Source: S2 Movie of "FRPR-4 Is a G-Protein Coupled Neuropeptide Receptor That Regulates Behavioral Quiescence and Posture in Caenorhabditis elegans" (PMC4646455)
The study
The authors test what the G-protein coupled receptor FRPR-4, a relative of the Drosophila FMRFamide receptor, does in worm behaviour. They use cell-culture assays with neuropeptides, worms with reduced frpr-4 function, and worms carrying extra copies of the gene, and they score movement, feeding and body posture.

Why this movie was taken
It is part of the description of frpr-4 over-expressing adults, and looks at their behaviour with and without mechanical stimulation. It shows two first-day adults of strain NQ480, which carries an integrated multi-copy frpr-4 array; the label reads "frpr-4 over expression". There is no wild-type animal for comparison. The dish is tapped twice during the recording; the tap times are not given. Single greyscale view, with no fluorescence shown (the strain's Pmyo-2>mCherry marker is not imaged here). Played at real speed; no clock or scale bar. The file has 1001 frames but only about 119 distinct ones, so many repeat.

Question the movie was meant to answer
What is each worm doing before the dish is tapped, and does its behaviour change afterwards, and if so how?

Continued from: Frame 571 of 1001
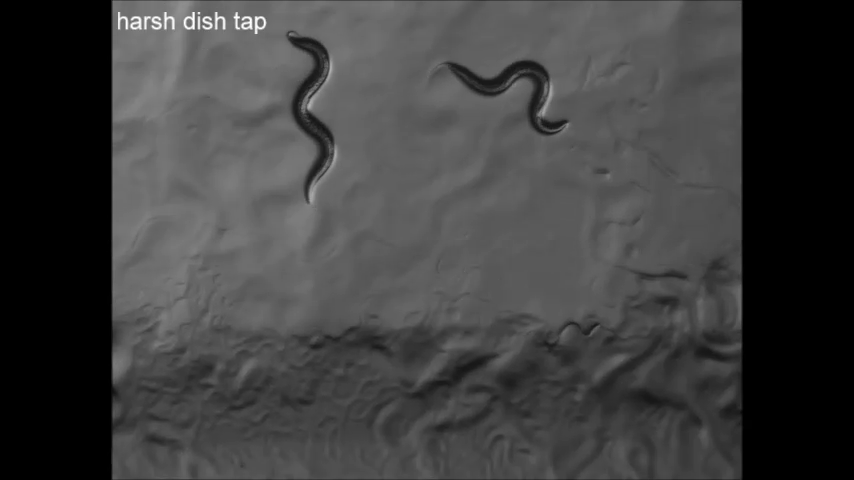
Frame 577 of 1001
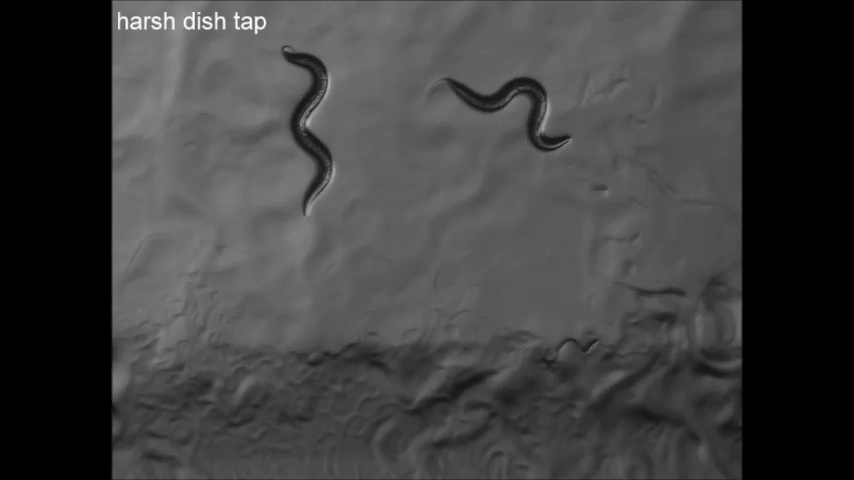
The left worm keeps reversing slowly, while the right worm keeps extending its head. Measured against agar marks, the left worm's head end pulls back and its tail end edges outward by the same small amount, while the bends between hold their places. A worm sliding backward along its own track does this, so the reversal circuit is still driving its ventral-cord motor neurons. Each step is well under a body width, but the steps since it came back into view all run the same way. They add up to about a tenth of a body length per second or less (at about 30 frames per second), and its head is now over a fifth of a body length behind its pre-tap place.

The right worm's head tip reaches outward for a third successive step, and the terminal curl now looks drawn out rather than deeper. The bends behind it stay almost fixed on the agar, so any forward creep at this moment is slight.

Head and neck muscles clearly work in this worm. Arousal after the harsh tap is now more likely than continued searching, though neither worm yet shows a vigorous escape.

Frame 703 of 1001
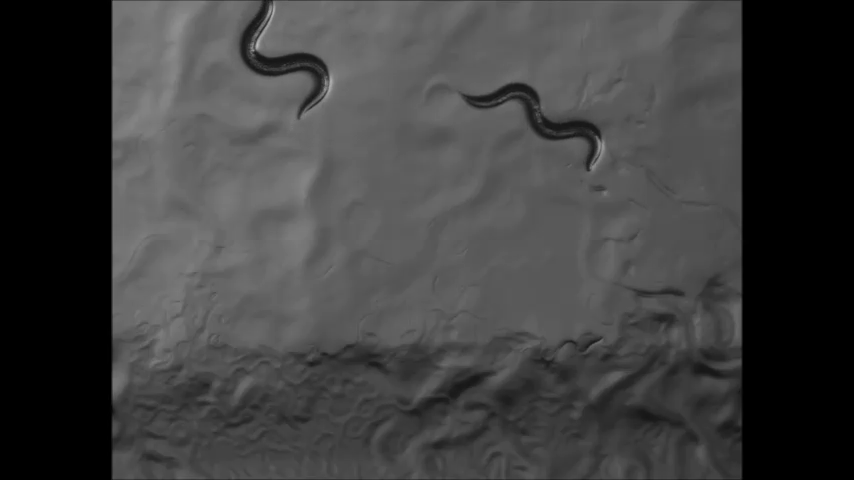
Both adults now crawl openly, so the harsh tap is followed by a switch from held posture to sustained locomotion. The left worm's reversal quickens to roughly 15% of a body length per second (at about 30 frames per second) and covers about half a body length, leaving a trace in the agar. Its trailing end retraces the curves its body occupied while new bends form at the leading end. If the searching end was the head, this is a long reversal, implying drive from AVA-type command interneurons to A-type motor neurons.

The right worm moves forward more slowly, by about a sixth of a body length: its head swings one way then the other, its tail slides off its old track, and the deep bends give way to shallower ones. B-type motor neurons are probably passing head bends backward.

These body waves argue against a motor block. The light tap gave only a brief backward shift in each worm, and the harsh one was followed by seconds of crawling. That graded pattern fits quiescence with damped arousal, which strong stimulation can reverse. Spontaneous waking or a summed effect of two taps remains possible, but two worms mobilising together makes spontaneous waking less likely.

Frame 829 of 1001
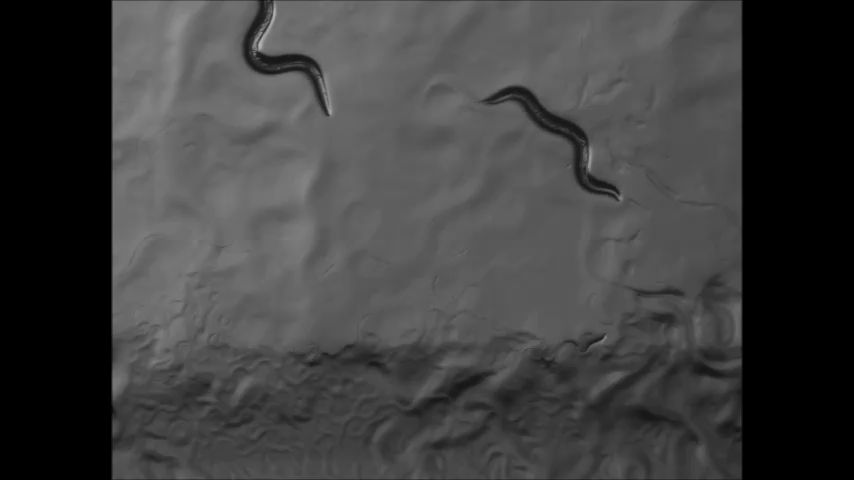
The two adults now diverge: the right worm keeps crawling forward slowly, while the left worm's reversal fades and stops. The right worm's head curls to one side, swings across to the other and then straightens as a new bend forms behind it. Its older bends stay nearly fixed on the agar while its tail slides along the track, the mark of a true propulsive wave, so its B-type motor neurons are probably coupled to the head circuit again. Its tail gains only about a tenth of a body length in some four seconds, which looks sluggish, though there is no wild type to compare.

The left worm slides back by roughly another tenth of a body length in the first two seconds, drawing more of its rear out of view, and then holds its visible bends in place. Its head slowly unhooks, straightens and swings across, much as before the taps, and is almost still for the last second. Reversal drive has probably lapsed, with no forward run replacing it, although its rear is out of view. Stopping is normal after a tap reversal, but its return to a still body suggests that the harsh tap's arousal may be brief, with quiescence returning.

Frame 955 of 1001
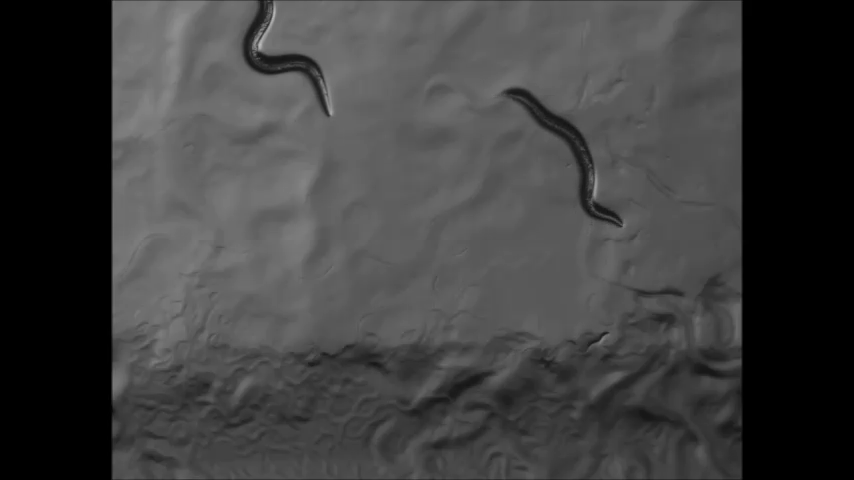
The two adults diverge further: the right worm resumes slow crawling after a near-pause, while the left worm now falls still even at its head. The right worm's head sweeps from one side to the other and back, about one cycle in some four seconds (at about 30 frames per second). During the first half, the bend behind its head flattens instead of travelling backward and the tail barely moves. When the head then swings back, the new bend persists behind it and the tail slides along its track. Only about a tenth of a body length is gained, so head rhythm and B-type body drive probably couple only intermittently, which refines the last note's fully propulsive wave.

In the left worm, the visible bends hold and head searching has stopped. This fits arousal from the harsh tap fading, possibly back toward FRPR-4-promoted quiescence, though an ordinary pause is possible and its rear remains unseen. The differing outcomes show that arousal is not equally lasting in both.

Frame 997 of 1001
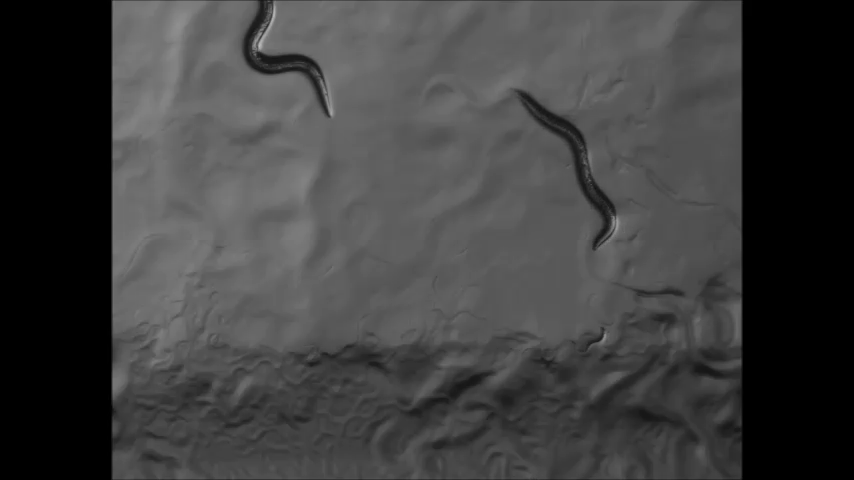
The right worm's head circuit and body wave are working together again as the recording ends. Over about 1.4 seconds (at about 30 frames per second) its head sweeps in one direction, from pointing outward to hooking back across the body axis. A new bend forms just behind the head, the older bends shift and flatten, and the tail slides forward by roughly a twentieth of a body length. That supports intermittent B-type motor neuron drive, now engaged, and slow forward crawling.

The left worm's visible body and head stay still, which extends its quiet spell and fits fading arousal, though its rear is still out of view. Meanwhile the small form at the lawn edge flexes, so conditions still permit movement.

Overall, both adults held their bodies still before stimulation, backed up only slightly after the light tap, and crawled for seconds after the harsh one. Damped arousal from extra FRPR-4 signalling is a likely reading, but two worms without a wild-type control cannot prove it.

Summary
Worms crawl when head and body motor circuits pass alternating dorsal and ventral contractions along the body. Touch neurons normally engage this machinery after a tap. Times assume 30 frames per second.

From 0 to 12 s, both frpr-4 over-expressing adults held their bodies still. The left worm moved only its head, and the right worm kept deep bends. The light-tap caption appeared by 12 s and the dish moved from 13 s. By 14.5 s both worms had backed up slightly: the left by 5 to 9% of its length, and the right mainly by pulling in its head. Both then stopped until the dish moved again at about 16 s. The harsh-tap caption came by 17 s, and both worms were out of view for most of the next second.

When they returned, the left worm's head lay about a seventh of a body length tailward and the right worm about an eighth forward on the agar, so locomotion began around the unseen interval. The left worm reversed most of a body length in all and stopped by about 25 s. The right worm crawled forward slowly and intermittently to the end. Extra FRPR-4 signalling probably promotes a quiescence that strong stimulation can reverse. This need not be the gene's normal role: removing frpr-4 does not abolish FLP-13-induced quiescence (PMC5241116).

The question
Partly answered. Before stimulation, the left worm made head movements without travelling and the right worm was still in a deeply bent posture (frames 1–385). After the light tap, both made a very small backward shift along their own tracks (frames 433–445), then held their places to 487 apart from small head movements. After the harsh tap, both moved much farther: displacement is already present at 547–559 and clear crawling is seen by 703. The left worm's reversal lapsed by about 757 and its head fell still by about 805, while the right was still crawling at 997. The responses therefore look graded, small to the light tap and longer to the harsh one. In sleeping wild-type larvae, too, strong stimuli evoke minutes of movement whereas weak ones disturb quiescence only transiently (PMC4273442).

Both response onsets were hidden, by blur for the light tap and by displacement out of view for the harsh one. Dish handling, repeated stimulation and spontaneous waking remain possible causes. Two worms without a tapped wild-type comparison cannot show that frpr-4 over-expression raised the arousal threshold.

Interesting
1. The left worm's head stayed active while its body was still. Body drive may be suppressed more than nerve-ring output. The observation is secure, the mechanism speculative, but the two can be separated: the RIS neuron strongly promotes head stillness during sleep and has less effect on body stillness (PMC7252393). Calcium imaging of head motor neurons, AVB and B-type neurons, with frpr-4 expressed in selected cells, could test this.

2. After the harsh tap the worms moved in opposite directions for different durations, and the initially stiller right worm stayed mobile longer, although both had backed up slightly after the light tap. Starting posture or arousal state may bias the choice of forward or reverse circuit. Direction is fairly secure for both; any rule is a guess from two animals. Many tracked worms given randomised taps, with touch-insensitive mec-4 controls, would test it.

3. The right worm's deep bends became shallower once it crawled: its span rose from just under 0.6 of its body length to over 0.8. The held posture may be state-dependent muscle tone rather than fixed deformity. In companion movies of the same study, one over-expressing worm on bare agar spanned a typical 0.64 of its length against 0.82 for one wild-type worm, and the legends report deep bends when frpr-4 is over-expressed in DVA, but not when flp-13 is lost. The change here is clear, its cause moderately uncertain. Curvature tracking with muscle calcium imaging, in quiescent and optogenetically aroused worms, could distinguish active tone from passive holding.

